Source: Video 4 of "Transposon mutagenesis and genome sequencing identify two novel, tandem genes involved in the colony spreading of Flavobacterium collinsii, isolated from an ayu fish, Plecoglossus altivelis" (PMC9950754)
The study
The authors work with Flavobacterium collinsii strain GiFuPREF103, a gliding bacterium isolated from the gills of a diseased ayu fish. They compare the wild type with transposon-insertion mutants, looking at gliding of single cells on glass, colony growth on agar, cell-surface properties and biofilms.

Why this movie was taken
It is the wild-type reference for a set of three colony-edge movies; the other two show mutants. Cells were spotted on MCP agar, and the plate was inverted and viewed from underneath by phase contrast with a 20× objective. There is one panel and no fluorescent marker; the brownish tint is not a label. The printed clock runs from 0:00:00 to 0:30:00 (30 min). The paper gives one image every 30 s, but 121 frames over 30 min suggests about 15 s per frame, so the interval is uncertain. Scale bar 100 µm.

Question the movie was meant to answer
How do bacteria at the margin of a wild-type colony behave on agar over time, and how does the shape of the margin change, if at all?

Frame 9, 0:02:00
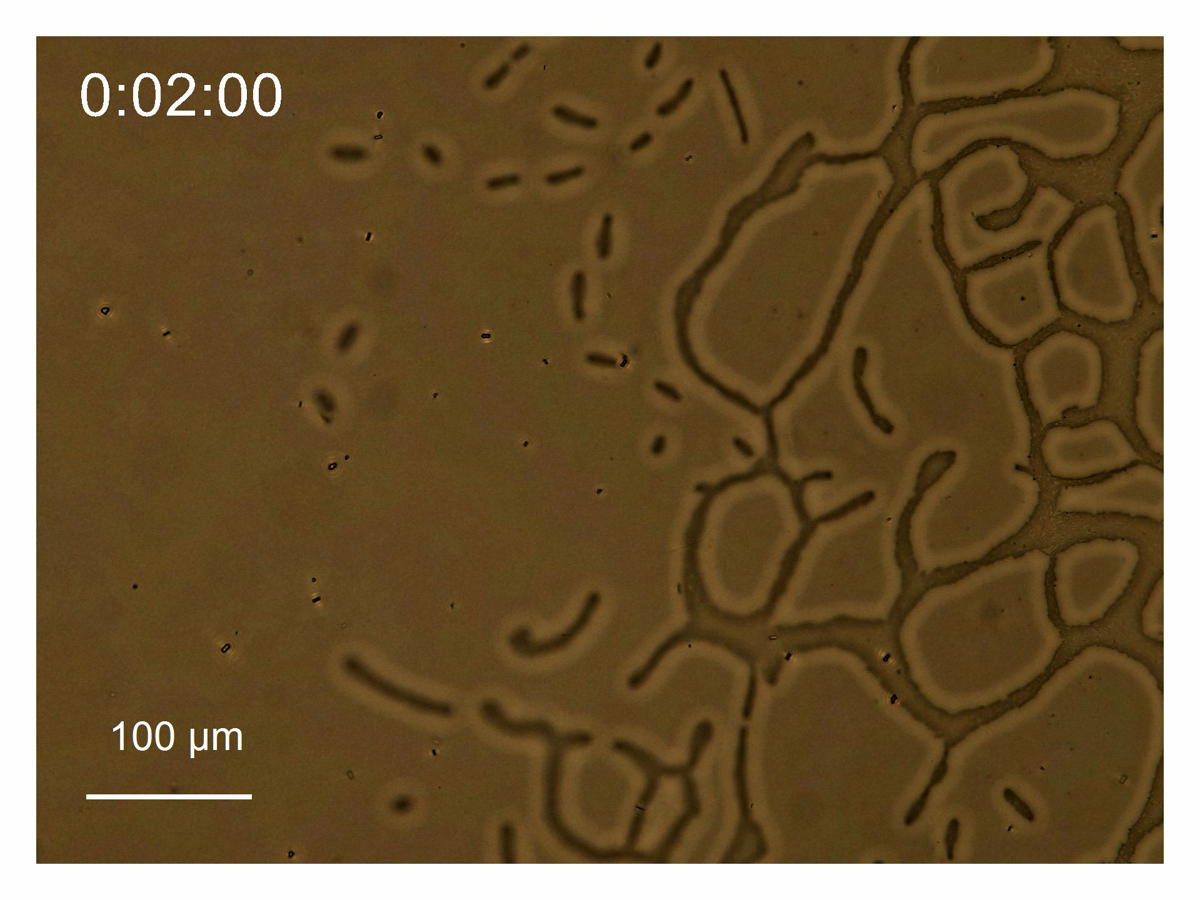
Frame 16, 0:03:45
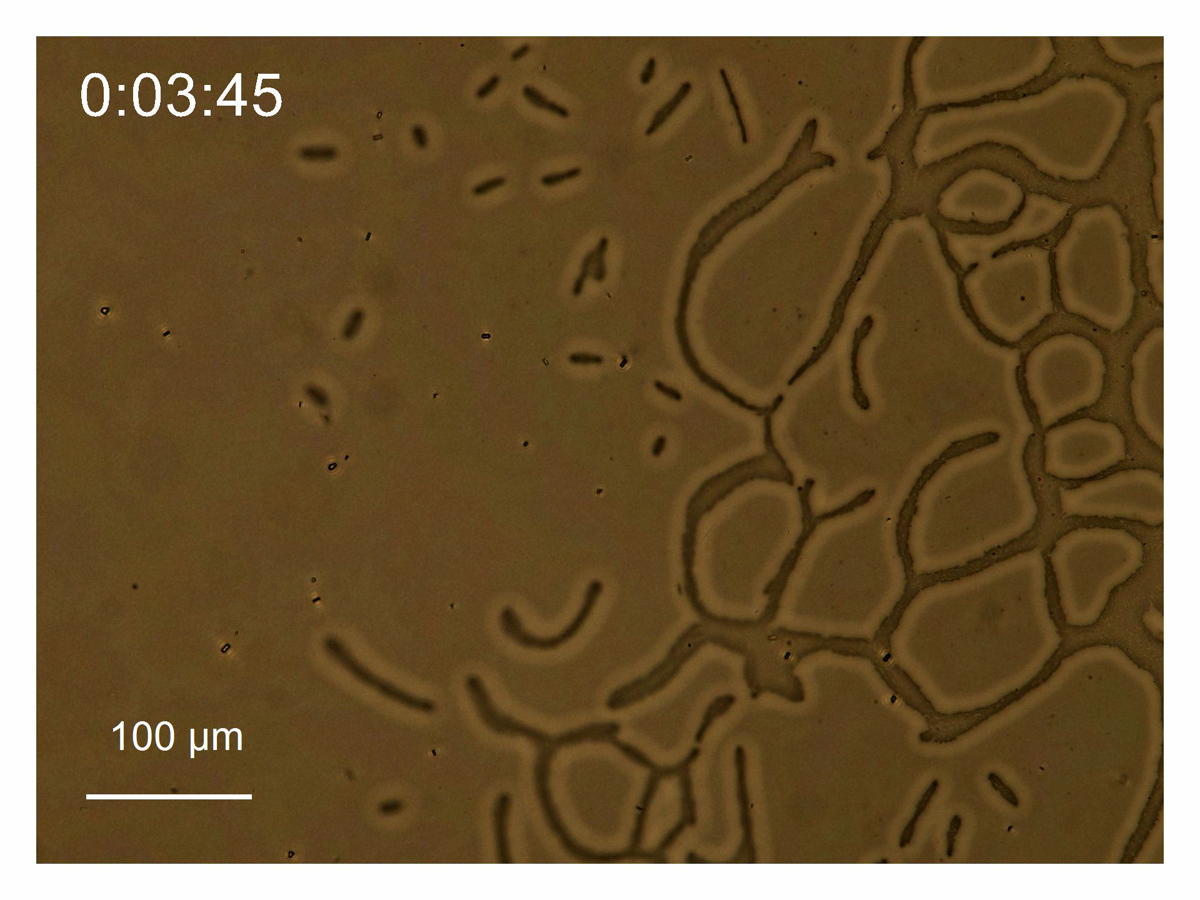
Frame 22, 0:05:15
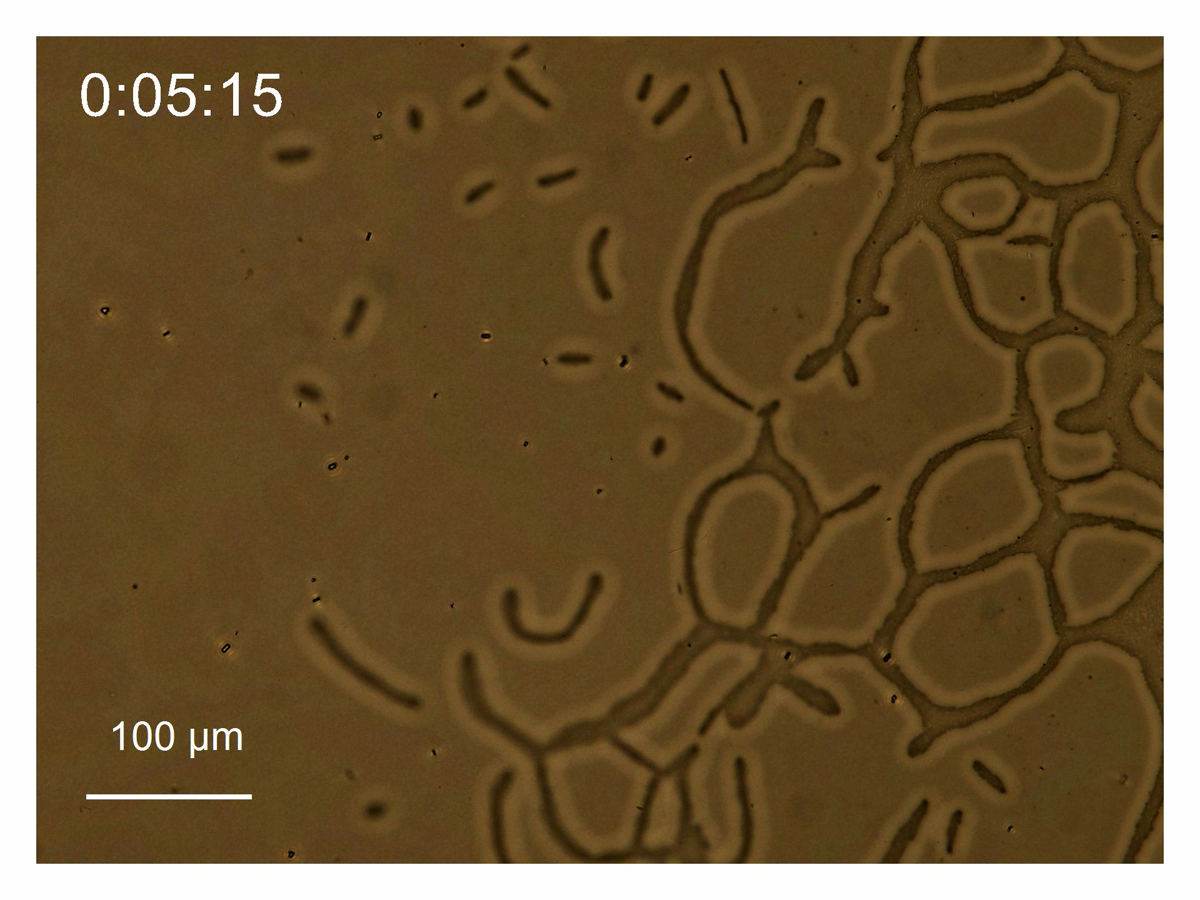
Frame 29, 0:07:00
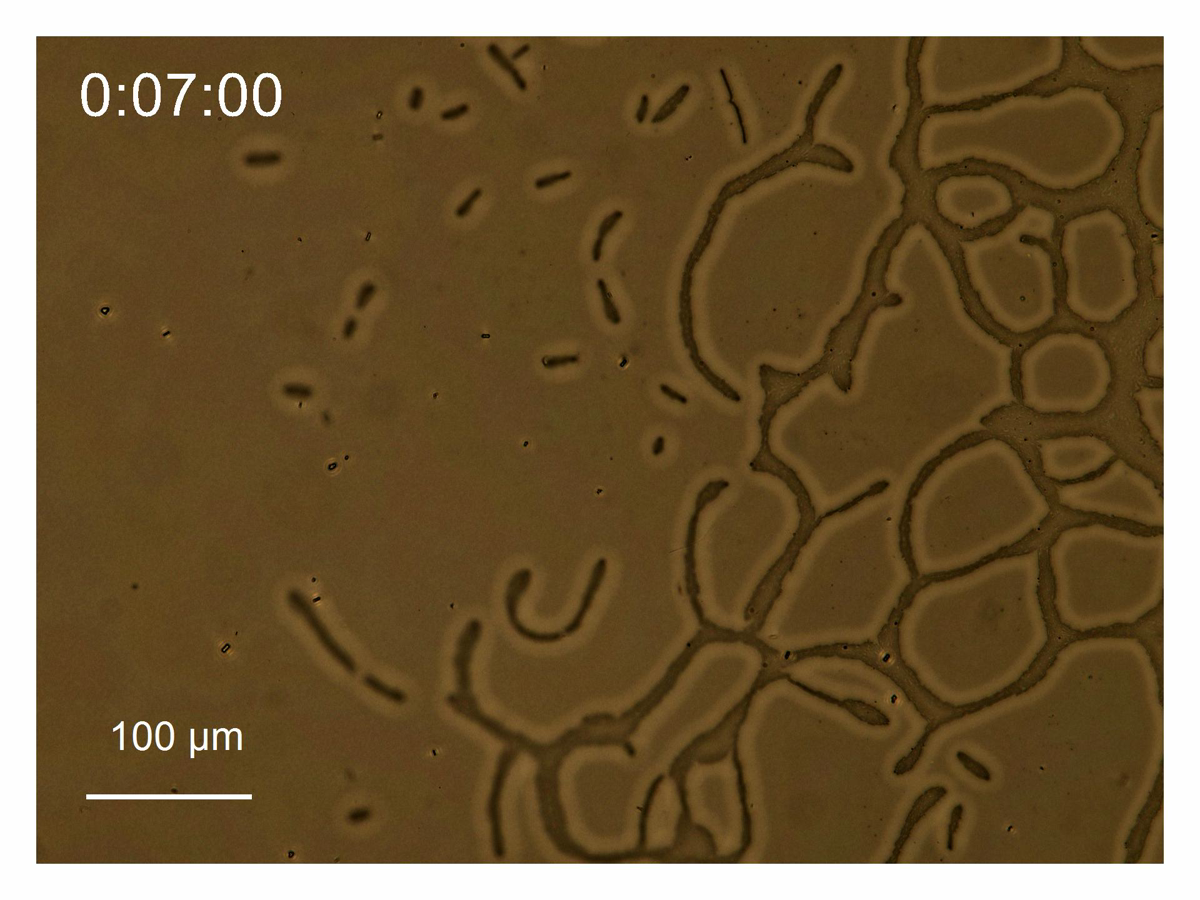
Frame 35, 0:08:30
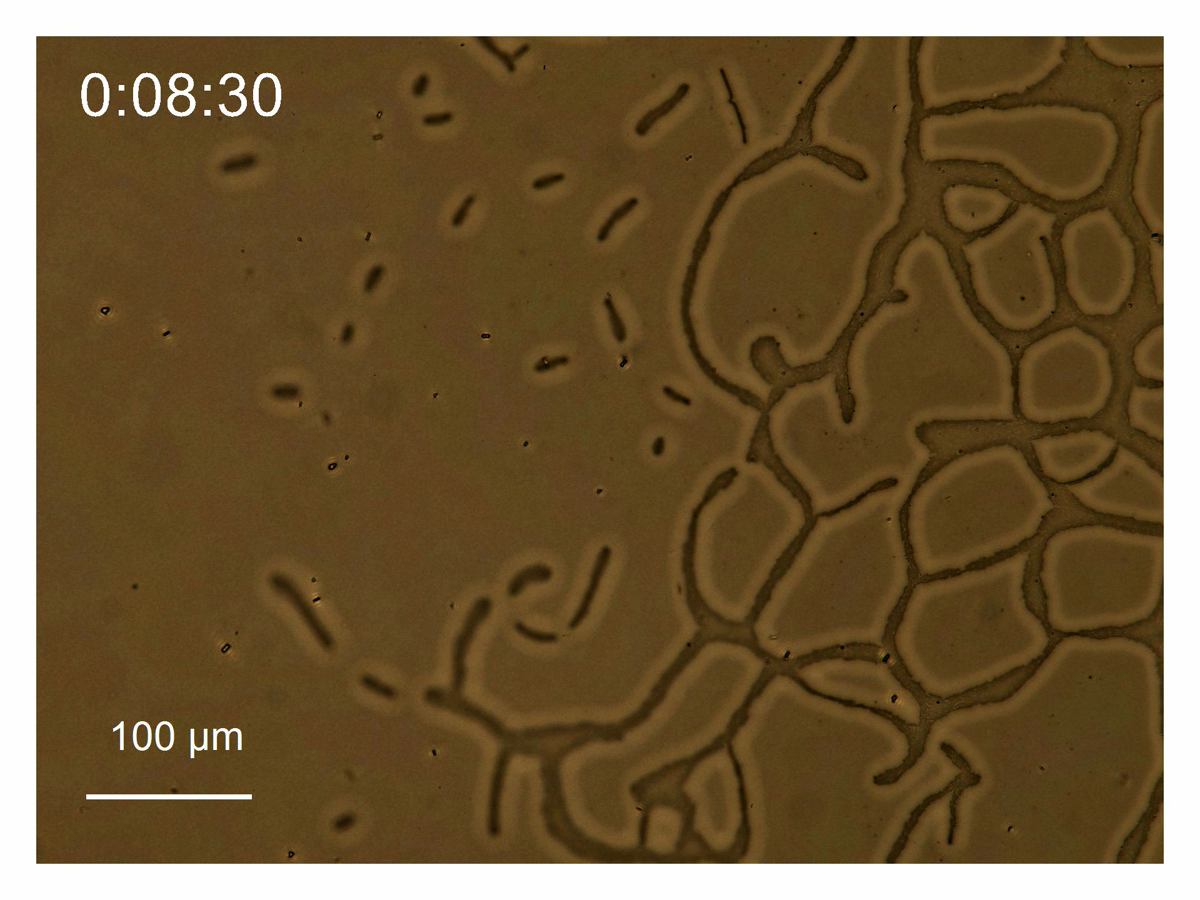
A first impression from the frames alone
Step-fronted cell packets run along strands, and use the same trunk in both directions. A thick packet rounds the ring via the outer, upper and inner walls (frames 9-29). On the trunk below, another blunt-ended step shifts outward around frames 25-31. Later a step on one flank of the same trunk runs back to the node (frames 52-62). The packets keep a steep front and look like an extra lane beside the strand, not a symmetric swelling. Reversal on one path argues against a simple one-way drain from colony to edge. Cells may travel as cohesive lanes with their own polarity, or the packets may be density waves in which individual cells move little. The speck carried in the first packet favours real transport there.

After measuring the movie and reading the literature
Thick patches run both ways along one strand
In one movie of a spreading colony of gliding bacteria, blunt-fronted thick patches moved along narrow bacterial strands, one patch carried a speck at about its own speed, and one strand showed a patch moving outward and, minutes later, another moving back toward the colony.

Untested first: no single cell is resolved, no second wild-type movie exists, and only one of three packets carried a tracer. What follows describes three fronts in one movie.

The wild-type colony margin is a web of narrow bacterial strands around bare holes. The first reader saw blunt-fronted thick packets moving along strands, and one trunk used in both directions. Both are there. A thick band goes up the outer wall of the leading ring, over its top and down its inner wall in frames 9-29, 16-23 µm wide where measured, with a blunt one-sided front. On the trunk below, a step on the outer flank moves outward at about 4.2 µm per frame in frames 28-33. A step on the inner flank moves to the node at about 4.0 µm per frame in frames 48-55. Fixed debris excludes drift. The inward swelling builds near a branch point around frame 43, so it is not seen to be the first packet turning round.

Do cells travel, or only a wave of thickness? In the ring, a dark speck stays at a node until the packet arrives, then is carried about 85 µm. In frames 21-26 it moved 7.0 and the front about 6.6 µm per frame. A wave through stationary cells should leave it behind. However, it lies 4-10 µm ahead of the fitted front, so bulldozing is possible, and rear specks looked slower by eye. By the clock it moves 0.47 µm/s, below the 1.24 µm/s of single cells on glass. The trunk packets have no such tracer, so return of cells is inferred.

Edge features shifting more than 4 px per frame were 11.7% of windows in wild type, 2.2% in FTN26 and 0.3% in FTN25. This favours active movement, but the mutants also have different edge shapes and fewer sampled windows.

Opposite flanks for opposite directions suggested a one-side rule. Over all edges the counts were balanced (1648 against 1608), so it is not supported, although the method caught only 25 of 121 windows on known steps. Lane polarity is untested.

The paper reports gliding clusters and flow from dense to sparse regions, with stills 10 min apart. The nearest opened paper has F. johnsoniae clusters reusing paths outward; circulating, cargo-carrying swarms are also known. What is left as new is small: timed packets on strands, and one trunk with an outward and then an inward front. It is a new case of known collective gliding.

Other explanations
1. Density wave with little cell displacement, about 12%. For: single cells unseen; no cargo in the trunk fronts. Against: ring speck still until the front came, then kept pace for 12 frames.
2. Passive fluid drainage or surface tension in a wet film, about 12%. For: strands break and retract; the mutants also differ in surface properties and have broader, thicker edges, so they are an imperfect control. Against: one-sided blunt steps, opposite directions on one trunk, fewer moving features in mutants.
3. Drift, focus change or unrelated shape fluctuation, about 1%. Against: fixed debris and kymographs.
Mechanism add-on, a handed rule (free space on the packet's right): not supported colony-wide, 1648 windows for and 1608 against; tiles 7 for, 9 against, 22 mixed. The trunk steps fit it (1 outward, 1 inward), but the ring packet on the outer wall seemed by eye to bulge on the other flank.

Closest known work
Nearest: PMC7918930 (passages opened). F. johnsoniae clusters at branch tips move outward and later cells follow paths of earlier clusters. Same: group movement on reused paths. Left as new: steep-fronted packets timed along strands, and one inward front on a trunk used outward before.
PMC10434198 (passages opened): Capnocytophaga gingivalis swarms circulate at about 20 µm/min (0.33 µm/s) and carry phage at that speed. Same: circulation, cargo, similar speed. Differs: swarms, not strand packets.
PMC8269157 (passages opened): clusters inferred to move in one direction, with matrix trails as guides; electron microscopy.
PMC11773418 (passages opened): C. ochracea micro-swarms with counterclockwise vorticity and waves; larger patterns.
PMC8481357 (passages opened): motile spherical F. johnsoniae microcolonies, 0.031 µm/s.
Searches found no two-way packets on a colony-edge strand; work outside open PubMed Central was not checked.

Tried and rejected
Handed rule over all edges: 1648 for, 1608 against; 7, 9 and 22 tiles. This test is weak: on two known steps it caught the motion in only 15 of 59 and 10 of 62 windows (none in the wrong direction; medians 2 and 0 px), and windows overlap.
Mutant control: sampled in two frame ranges (4-24, 90-105) against frames 2-121 in WT, with far fewer windows (2466 and 4758 against 27,908).
Failed fits: width maximum on the ring (jumps) and outward trunk (sticks at window ends); pooled front slope 1.8 µm/frame (junction error) and inward edge slope 2.8 when noisy frames 46-47 and 56 are included, a check. First edge run gave no output, rewritten.
Slower specks at the packet's rear: by eye only.

